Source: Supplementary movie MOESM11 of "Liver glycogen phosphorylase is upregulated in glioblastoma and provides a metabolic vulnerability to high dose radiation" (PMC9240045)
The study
The authors use shRNA to knock down PYGL, the liver isoform of the glycogen-degrading enzyme glycogen phosphorylase, in human glioblastoma cell lines, expose the cells to ionising radiation, and follow growth, division and metabolism.

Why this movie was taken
It belongs to a set of live recordings of U87MG cells with control or PYGL shRNA, with or without radiation. This one shows irradiated control cells (shControl, non-targeting shRNA). The dose is not given for the movie; 12 Gy was used for the related imaging. DNA is labelled with the live dye SiR-DNA, shown in red; nothing else is labelled. Single panel, spinning disc confocal, 20x or 63x objective (which one is not stated). The methods give one image every 2 min, within 72-96 h after radiation; no clock or scale bar is visible in the frames supplied, and many frames in the file are repeats.

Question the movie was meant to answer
How do the nuclei and DNA of irradiated control cells behave over time, and how does any division proceed?

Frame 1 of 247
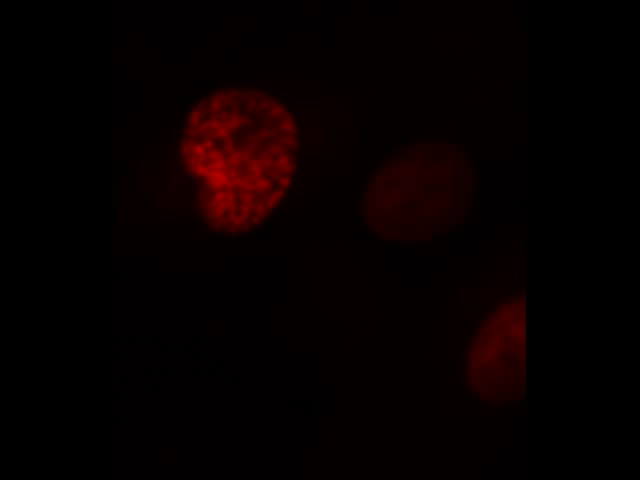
These are U87MG glioblastoma cells two to four days after ionising radiation, carrying a non-targeting shRNA, so PYGL and glycogen breakdown should be intact. Radiation breaks DNA, and a cell normally holds at its checkpoints, chiefly G2/M in many irradiated tumour cells, until repair allows Cdk1-cyclin B to drive mitosis. Chromosomes then condense, the nuclear envelope opens, the spindle aligns and separates the chromatids, and two nuclei re-form. Cells that enter with unrepaired or misjoined DNA can leave bridges, lagging fragments or micronuclei, or fail to divide. SiR-DNA reports only the chromatin; spindle, envelope and cell borders are inferred.

Three nuclei are present, and one stands apart. Its chromatin is gathered into coarse, bright clumps and short threads with dark gaps between them, still held within a smooth, sharp outline, so the envelope is probably intact. This suggests early prophase, or late G2 chromatin beginning to condense, although coarse interphase heterochromatin would look similar in a single frame. The darker patch inside is probably a nucleolus, and the notch in one flank could be a lobed envelope or a centrosome-side indentation. Its two neighbours are smooth and dimmer, consistent with interphase, though focus and dye uptake may contribute.

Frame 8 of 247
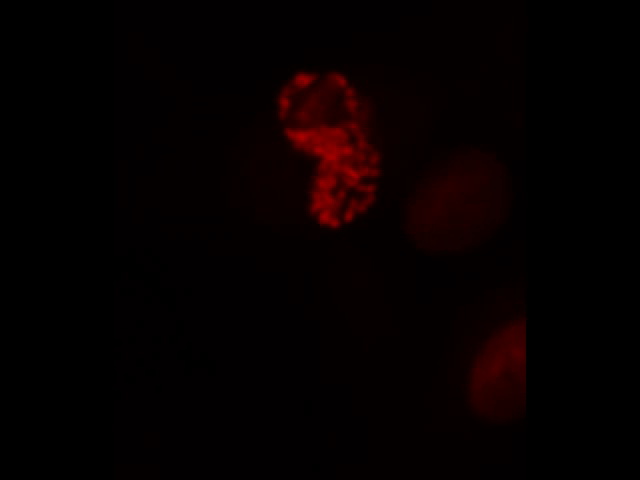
The cell apart from its neighbours is now committed to mitosis. Its chromatin has resolved from coarse clumps into separate bright rods and dots, as expected when Cdk1-cyclin B and condensin compact the chromosomes. This supports prophase over the interphase heterochromatin I left open, and the discrete rods argue against the smooth masses of apoptotic condensation.

In one lobe the chromosomes line the rim around a nearly empty interior. In other cells prophase chromosomes stay tethered to the envelope, so the envelope, or its recent footprint, probably still shapes this outline; whether it has just opened cannot be told from DNA alone. The hollow could be a dispersing nucleolus, or space cleared by an early spindle.

The notch has deepened and the nucleus has narrowed and shifted toward its neighbour. Microtubule and dynein pulling, with cell rounding, could do this. The two neighbours remain smooth interphase nuclei. The change takes two new images, about 4 min if each stands for the stated 2-min interval.

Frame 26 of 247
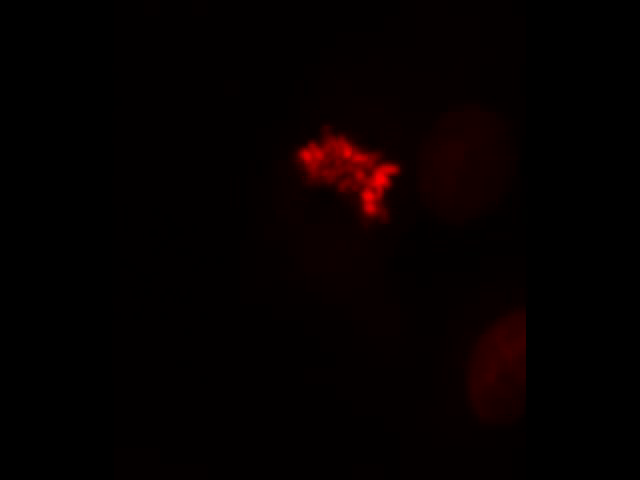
The cell has opened its nuclear envelope and entered prometaphase. The smooth outline that held the chromosomes to the rim disappears in one step between distinct images, and the hollow lobe collapses inward, as expected once lamins disassemble and spindle microtubules capture kinetochores.

The chromosomes first gather into two clusters joined by a narrow neck. These match the two lobes of the former nucleus, and they then draw together into one ragged, bent band, so this is congression rather than anaphase. Kinesin and dynein motors probably drive it, while the spindle checkpoint holds chromatid separation. A faint body beside the neck, no longer distinct by the end, may be a late-joining or out-of-focus chromosome.

The band is not yet a flat plate. Its bend could be unfinished alignment after starting from a lobed nucleus, or a multipolar spindle, which occurs in other irradiated cells; DNA alone cannot decide. The nearest neighbour's nucleus stays in interphase but shifts position while the other holds still, probably real cell movement.

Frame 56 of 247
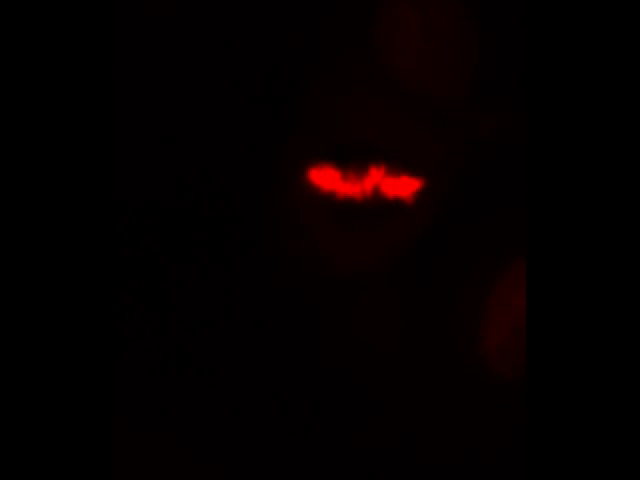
The cell has completed most of congression and is now at or near metaphase. Its ragged, bent band thins and straightens into a single compact plate, as expected when sister kinetochores attach to opposite poles and motors and microtubule turnover balance the chromosomes midway. This favours a bipolar spindle over the multipolar one I left open. A small chromatin piece lagging on one side rejoins the band before it straightens, so it was probably a late-congressing chromosome rather than a detached fragment, though small acentric fragments could go unseen.

The plate also rotates, probably as cortical dynein pulls on astral microtubules to orient the spindle. Its middle stays thinner and uneven between two dense ends: a ring of chromosomes seen edge-on, a trace of the two nuclear lobes, or incomplete alignment. No chromatids have separated, so the checkpoint is probably still restraining APC/C-Cdc20.

Both neighbours remain in interphase; the nearer nucleus moves well away while the plate stays nearly in place, indicating cell migration rather than stage drift.

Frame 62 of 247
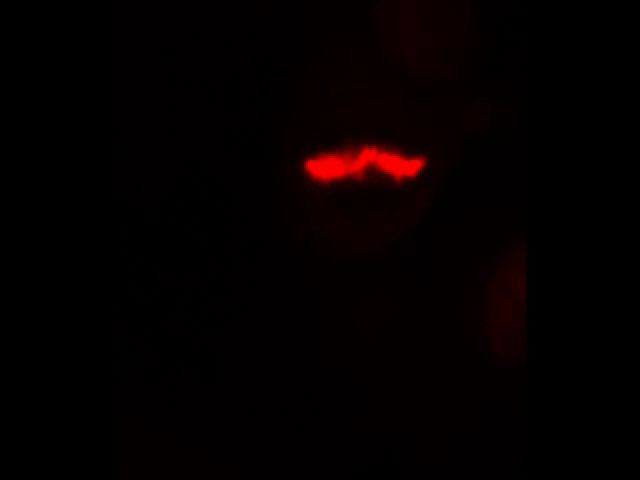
The cell is still holding at metaphase, with its sister chromatids together, while the spindle adjusts the plate. In the single new image of this interval, the two dense ends come closer to level and the stepped middle re-forms as a shallow arch bowed toward one pole. Chromosomes at a metaphase plate in other cells oscillate as kinetochore microtubules grow and shrink, and the spindle itself rocks; either could produce this, as could a slightly different optical slice. The bowing is too small, and too confined to the middle, to be anaphase.

The thin middle persists, so some chromosomes may not yet be stably attached and the checkpoint probably remains on. A faint cytoplasmic haze outlines a rounded cell, with darker zones flanking the plate, most clearly on one side now. These could be spindle regions that exclude dye-retaining organelles, which would fit a bipolar spindle.

Both interphase neighbours shift together with the plate, so this displacement is field drift rather than spindle movement.

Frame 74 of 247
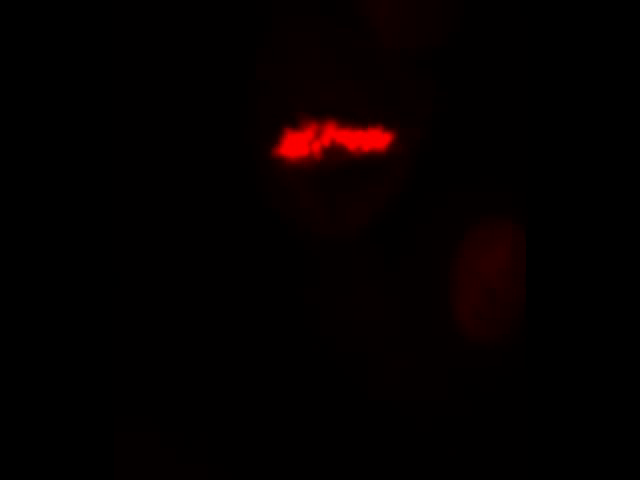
The cell remains in metaphase, and its chromosomes are still being repositioned within the plate rather than pulled apart. The shallow arch first persists, then its longer arm levels out, while the other arm stays a thicker, slightly tilted cluster. The thin stretch between them opens into narrow clefts that outline single chromosomes or arms. These clefts run across the plate, roughly along the presumed spindle axis, so they separate neighbouring chromosomes, not sister chromatids; anaphase would instead give two parallel sheets moving apart.

Kinetochore microtubules growing and shrinking probably drive this jostling, although a sharper or shifted optical slice could also reveal gaps already present. An uneven plate fits incomplete attachment and continued checkpoint restraint of APC/C-Cdc20, but a ring of chromosomes cut by the slice remains possible. No separate fragment is evident, so radiation damage cannot be read from this shape. Both neighbours stay in interphase and shift with the plate, again mainly field drift.

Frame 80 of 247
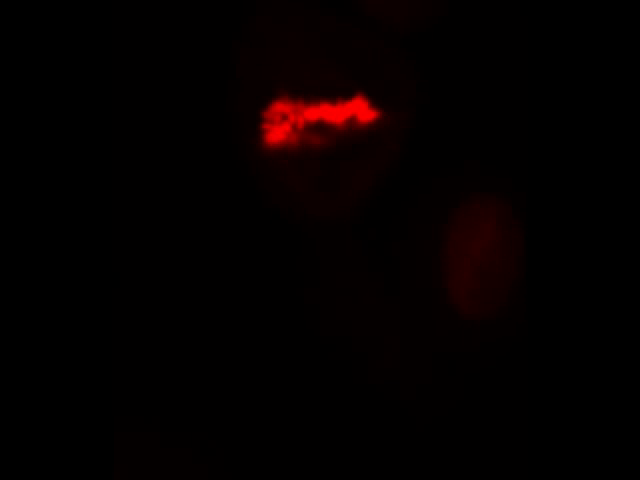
The cell's metaphase plate loosens or tips over at one end, while the rest stays compact, so chromatid separation is not yet established. In the single new image, the thick cluster broadens along the presumed spindle axis and opens into small loops and gaps between chromosomes. A fainter band of chromatin extends from it beneath the bright plate, making a lopsided hairpin.

The simplest reading is that the spindle has rolled, so a ring-shaped plate is now cut obliquely and its far side shows out of focus. This strengthens the ring idea I left open. Alternatively, some chromosomes have lost alignment, through unstable kinetochore attachment or weakened cohesion, or anaphase is starting unevenly. The opposite arm remains single and about as thick as before, which argues against synchronous anaphase. A radiation-damaged, lagging piece cannot be excluded, but the faint band has no clear free fragment.

The interphase neighbours shift broadly with the plate, again mostly drift.

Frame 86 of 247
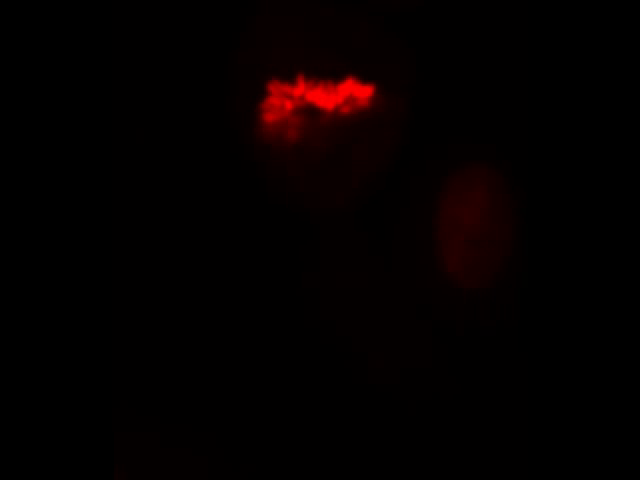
The cell remains in metaphase or a metaphase-like state, its chromosomes still shifting without separating into two sets. In the single new image, the looser end of the plate spreads further toward one presumed pole as a dimmer, blurred fringe, and the faint band formerly beneath the middle is no longer distinct. A narrow, dim lip of chromatin now appears beneath the opposite arm too, leaving a dark space under the centre.

Chromatin curving away on the same side at both ends fits a ring-shaped plate seen obliquely as the spindle rolls, with its far rim out of focus. Alternatively, chromosomes at the loose end are losing alignment through unstable attachments or cohesion fatigue, which prolonged metaphase causes in other cells (PMC3149067). Uneven anaphase is less likely, because no matching set moves toward the other pole. No free fragment is clear, so radiation damage remains unproven.

The neighbour that first lay nearest has now left the field. The other stays in interphase and moves the same way as the plate but further, so drift accounts for only part of its displacement.

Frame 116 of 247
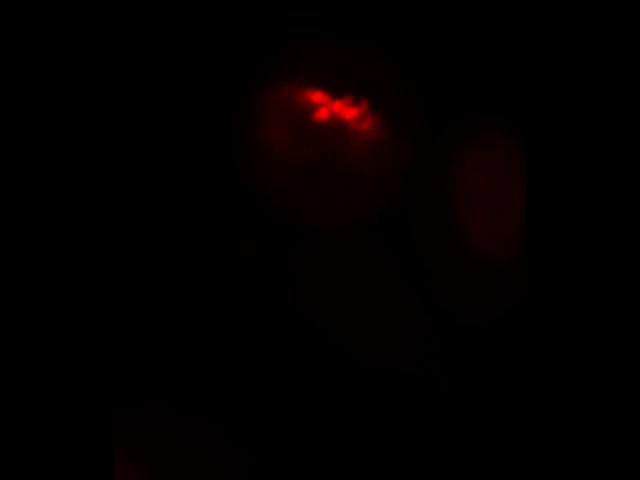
The cell is still in a metaphase-like arrest, and its whole spindle is probably turning and tipping rather than pulling chromatids apart. The loose end first tightens as its fringe fades, then the plate swings so that this end points away from the neighbour's side and the other dips. Finally the sharp chromatin shortens to a small cluster of rods, leaving a dim haze where the loose end lay.

DNA cannot vanish this fast, so most chromosomes have probably left the optical slice as the plate tilts. The near neighbour's nucleus also looks fainter, so focus drift likely adds to this. A short chromosome cluster juts from one face of the plate, perhaps a poorly attached chromosome, or part of the tilted ring; no matching set moves the opposite way, so anaphase is not evident.

The plate lies off-centre in a rounded cell outlined by cytoplasmic haze, suggesting an eccentric spindle. The neighbour stays in interphase, moving independently of the plate. Prolonged checkpoint signalling is plausible, but radiation's contribution is unproven.

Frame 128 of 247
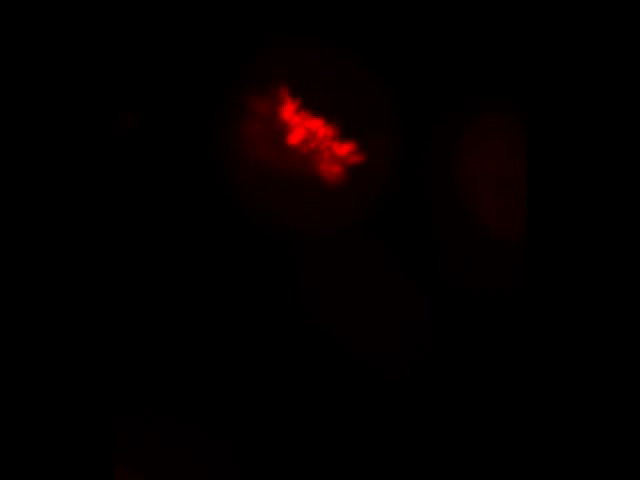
The cell is still in a metaphase-like state, and its spindle keeps turning. The plate swings further the same way, its end nearer the neighbour dipping, and now crosses closer to the middle of the rounded cell, weakening my idea of a stably eccentric spindle. Dynein pulling on astral microtubules at the cortex probably drives this.

The sharp chromatin regrows from a short cluster to a long band, confirming that the missing chromosomes had left the optical slice. It first appears as two close rows bridged by rods, then as one broad, ragged band with small gaps. Bridged rows that do not move apart fit an obliquely cut ring better than anaphase.

The cluster jutting from one face persists, and a blurred clump gathers beside the dipping end on that same face. These could be the tilted rim or chromosomes still failing to align, which would keep the checkpoint on; radiation's contribution remains unproven. The near neighbour stays in interphase, its nucleus dimmer, probably from focus.

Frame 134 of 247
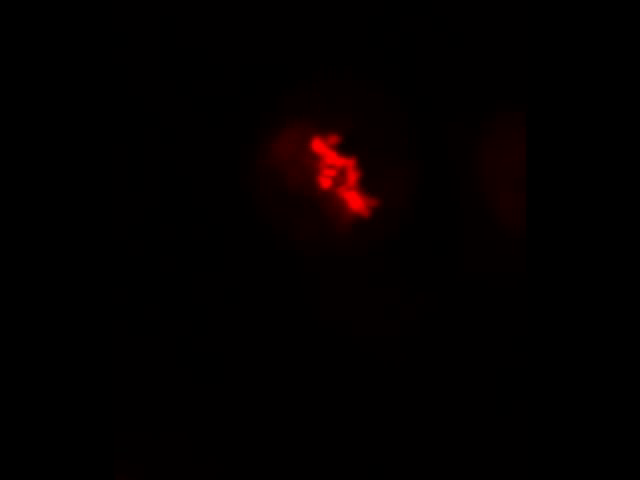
The cell is still in a metaphase-like state, and its chromosomes are being rearranged within the plate without separating into two sets. Most of this interval shows no change. In its single new image the plate steepens further in the same rotational direction, and the broad, ragged band becomes shorter and narrower.

Midway along it, chromosomes bow around a small dark gap, with two short bodies on the face where the cluster jutted before. Both ends remain single, dense bundles, which argues against anaphase. A gap encircled by chromatin again fits an obliquely cut ring, but the two bodies could be poorly attached chromosomes that keep the checkpoint on.

The blurred clump beside the dipping end fades to a haze as that end grows denser, so its chromosomes either joined the plate or left the optical slice. A small piece now projects from the other end toward the opposite pole, still close to the plate; a radiation-made fragment cannot be distinguished. The near neighbour stays in interphase and shares the sideways shift, so part of this movement is drift.

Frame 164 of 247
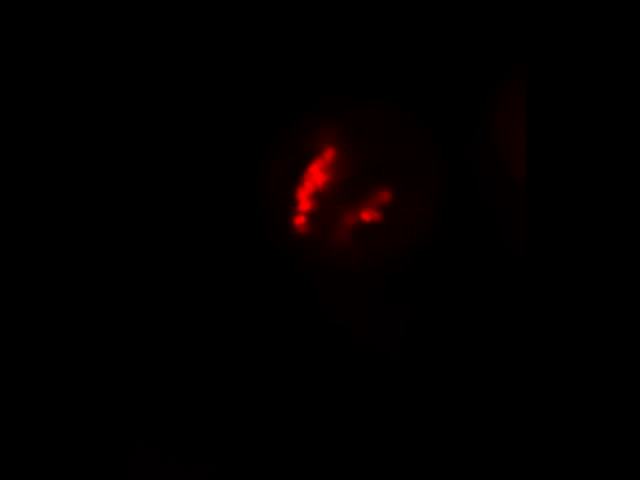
The cell remains in a prolonged metaphase-like state, but its chromosomes now lie in two arms, which suggests a plate on a spindle with more than two poles. First the plate tightens: the small gap closes, the two jutting bodies merge with the band or leave the slice, and chromosomes form a straight, compact plate as its rotation continues.

A second, faint chromatin arc then appears on the neighbour's side, set about 30 degrees from the main band and converging toward it at one end. The main band shifts outward by about a third of its length and a dark gap opens, but the arc only sharpens; it does not move outward the opposite way. The band also stays single and nearly as thick as before. Separated chromatids would form two thinner, roughly parallel sets receding from each other, so anaphase is not established. The arc holds about a quarter of the chromatin signal in this slice. A curved bipolar plate partly out of focus, or a very skewed early anaphase, could look alike.

The spindle checkpoint probably still restrains APC/C-Cdc20. This is 25 images after envelope breakdown, whereas two control cells in companion movies, one irradiated, separated chromatids after 7. A short projection from the band toward the gap disappears, perhaps an arm or a chromosome leaving the slice. No bridge or clear lagging fragment is visible.

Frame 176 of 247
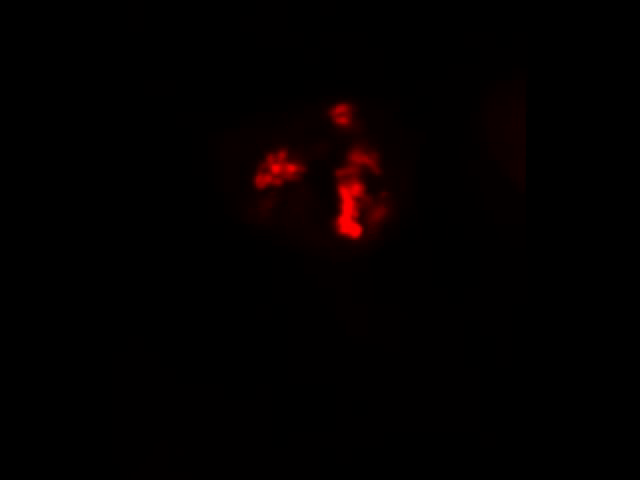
The cell is now separating its chromatids, probably on a multipolar spindle. The main band splits lengthwise into two parallel sheets with a clear gap, the first convincing sign of cohesin cleavage by separase. The second arc does not split in step with it; it now appears as a small ring of chromosomes beyond the sheets, as another arm of a multipolar plate would. Chromatid separation begins 26 images after envelope breakdown, against 7 in the companion control cells.

The outer sheet then moves well away as a compact, knobbly cluster, roughly doubling its distance from the inner sheet within one image. The inner sheet comes to lie beside the remains of the ring; whether these share one pole or are bound for two cannot yet be told. A small separate cluster, earlier only a haze, sharpens far from both, perhaps at a further pole; stray chromosomes missed by a tilted bipolar spindle remain possible. The cytoplasmic haze broadens from round to angular, suggesting elongation.

Extra centrosomes arise in other irradiated cells (PMC4930206), and mitotic delay alone can fragment centrosomes (PMC5474744); either could supply extra poles. Unequal chromosome inheritance looks likely, though one slice cannot measure it. No continuous bridge is visible.

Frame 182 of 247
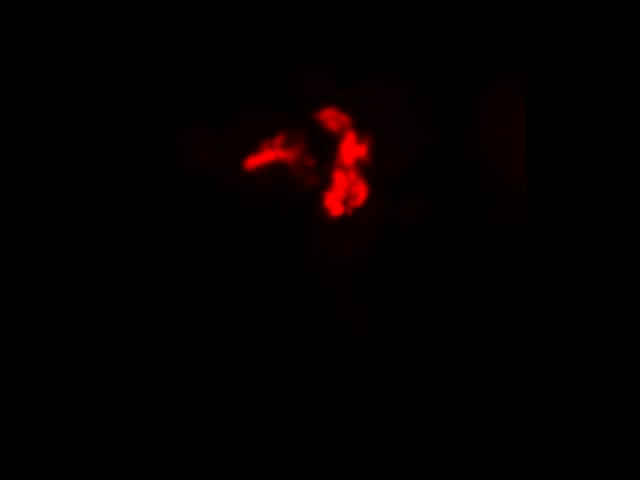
The cell is in late anaphase and has begun to furrow, its cytoplasm drawing out into three lobes as the separated chromosomes pack into denser masses. In the single new image the cytoplasmic haze changes from a rounded, angular outline to three lobes with deep clefts between them. This suggests RhoA-driven cortical contraction between spindle poles, and three lobes favour three poles. The membrane is unlabelled, so furrowing is read from the haze alone. Smaller bulges at the lobe tips are probably polar blebs.

The outer set tightens from a knobbly cluster into a dense bar, while the inner sheet and ring remains draw together into one looped, lobed mass. The gap between the two groups does not widen, so most poleward movement in this slice may be over. The small separate cluster broadens and now almost touches the larger mass: it may be joining that group, or be part of it brought into focus. The unequal masses still fit a multipolar or skewed division, but chromatin entering the slice also adds brightness.

Faint chromatin now trails from the bar into the gap, the first candidate lagging material, though it could be out-of-focus arms; no continuous bridge is seen.

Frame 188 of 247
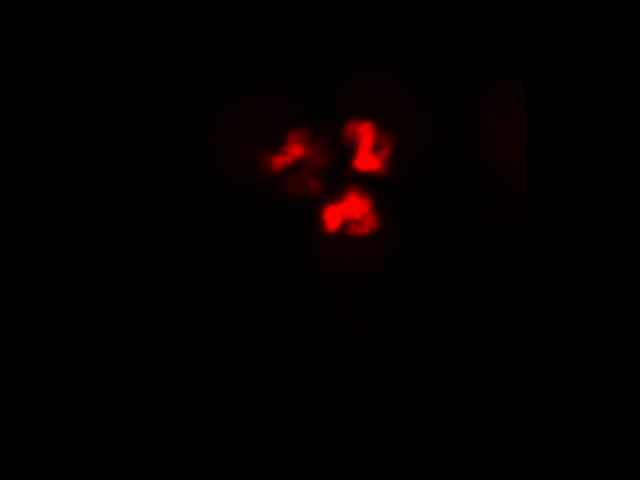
The cell is now dividing its chromosomes three ways, and it is probably in late anaphase or telophase. In the single new image, the large looped mass breaks into two dense, separate groups with a dark gap between them, while the small cluster is no longer separate and has probably merged with the neighbour-side group. Both groups curve like chromatids gathered around a pole, so the inner sheet and ring material were bound for two poles rather than one.

The three cytoplasmic lobes round up, each now holding one chromatin group, with a dark cleft clearest between the neighbour-side and lower groups. This fits furrows pinching between three spindle poles, although membranes are unlabelled and cytokinesis is not yet shown to be complete.

The third group, formerly the bar, looks smaller, dimmer and blurred, with roughly a quarter of the chromatin signal in this slice, so it may be underloaded or partly out of slice. Faint chromatin still lies between it and the lower group: a lagging piece or out-of-focus arms. Three-way segregation makes aneuploid daughters likely, but this movie alone cannot attribute it to radiation.

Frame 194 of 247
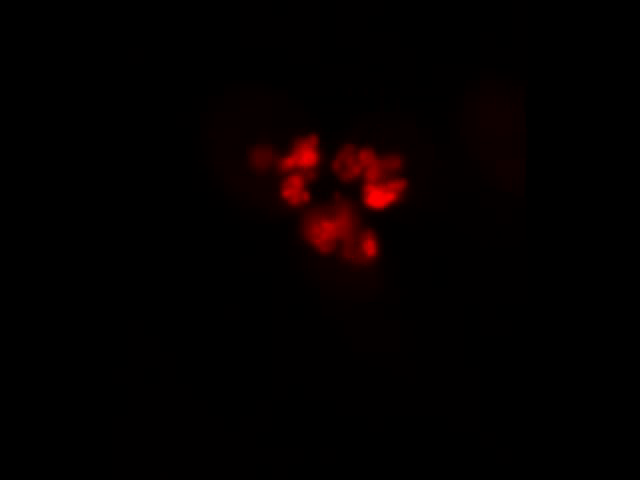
The cell has probably passed into telophase, with three chromosome groups beginning to re-form nuclei that are fragmented and lobed. In the single new image each dense mass gives way to several rounded clumps, most of them dimmer, softer and mottled inside. This is expected when Cdk1 activity has fallen, phosphatases reverse condensation, and envelope assembles around chromatin. Chromosomes left apart at a disordered pole can be enclosed separately; BAF, which normally crosslinks them into one mass, may not bridge such gaps. A shifted optical slice could also change brightness and shape, and the envelope is unlabelled.

The former bar now has a second clump beside it, where faint chromatin lay before, so that material was probably part of this group out of focus rather than a lagging piece. Its underloading is therefore less certain. A faint round body lies beyond it, a candidate micronucleus. Three cytoplasmic lobes persist with no bright bridge between them, but complete cytokinesis remains unproven.

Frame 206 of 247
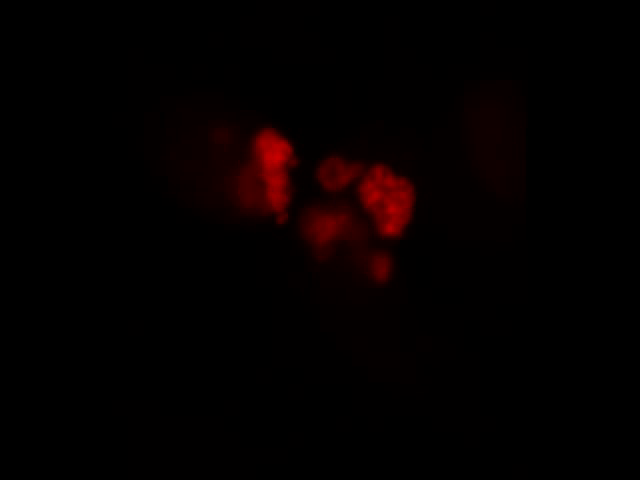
The cell's three chromosome groups continue telophase, but the cytoplasm is no longer dividing equally three ways. The cleft between the neighbour-side and lower lobes becomes much shallower, while the clefts setting off the former bar's lobe stay deep. This suggests that one furrow is relaxing before abscission, although chromatin and cytoplasm moving into the notch could also fill it.

The group nearest the neighbour shows re-spreading best: its dense clumps merge and swell into a larger, softer, mottled nucleus with a lobed outline, as expected when chromatin decondenses inside a re-forming envelope and nuclear import begins. A small round body stays beside it, its centre now paler and its link to the main mass thinner, a likely micronucleus or lobe built around chromosomes left apart.

The former bar's two clumps fuse into one column and move outward with their cytoplasmic lobe, while the neighbour hardly shifts, so this is real separation. Small beads remain along its edge. A faint strand briefly seems to link it to the lower group, then is gone: perhaps a resolving chromatin bridge, or overlapping blur. The lower group dims and stays blurred in two parts, partly from focus. The faint round micronucleus candidate moves out with the bar's lobe.

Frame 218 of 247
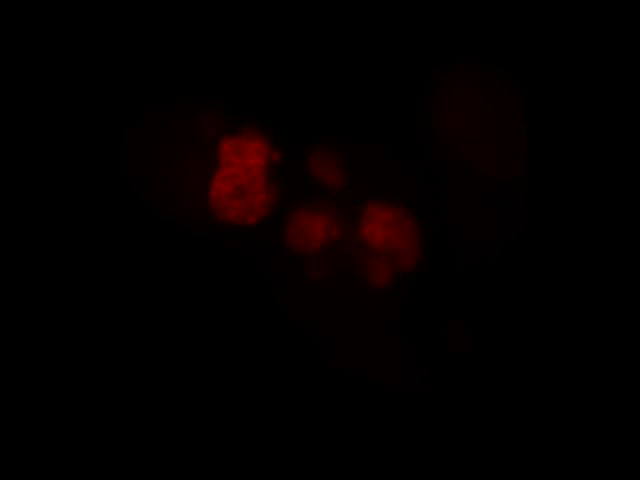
The daughters are rebuilding interphase-like nuclei, and two of the three chromatin groups now appear to share one cytoplasm. The cleft between the neighbour-side and lower lobes is gone and one continuous haze surrounds both, while a deep gap still sets off the former bar's cell. Furrow regression would do this, leaving one multinucleate and one separate daughter; close overlap of two cells remains possible without a membrane marker.

The nucleus from the former bar swells from a narrow column into a broad, two-lobed, finely mottled nucleus, as expected when condensin-driven compaction is reversed and nuclear import inflates the re-formed envelope. A dark patch in the lower lobe may be a re-forming nucleolus. The bead at its lower end is absorbed or hidden, while the side bead stays separate, a likely micronucleus. The faint round body now lies close to this nucleus.

The nucleus nearest the neighbour moves down, against the neighbour's drift, and leaves its small companion behind with the visible link lost, strengthening the micronucleus reading. It now abuts the small body I assigned to the lower group, as could happen inside a common cytoplasm. The remaining lower clump rounds up separately.

Decondensation lowers brightness, but the companion's strong fading and blur also suggest it is leaving focus. Several unequal nuclei make aneuploidy likely; radiation's role remains unproven.

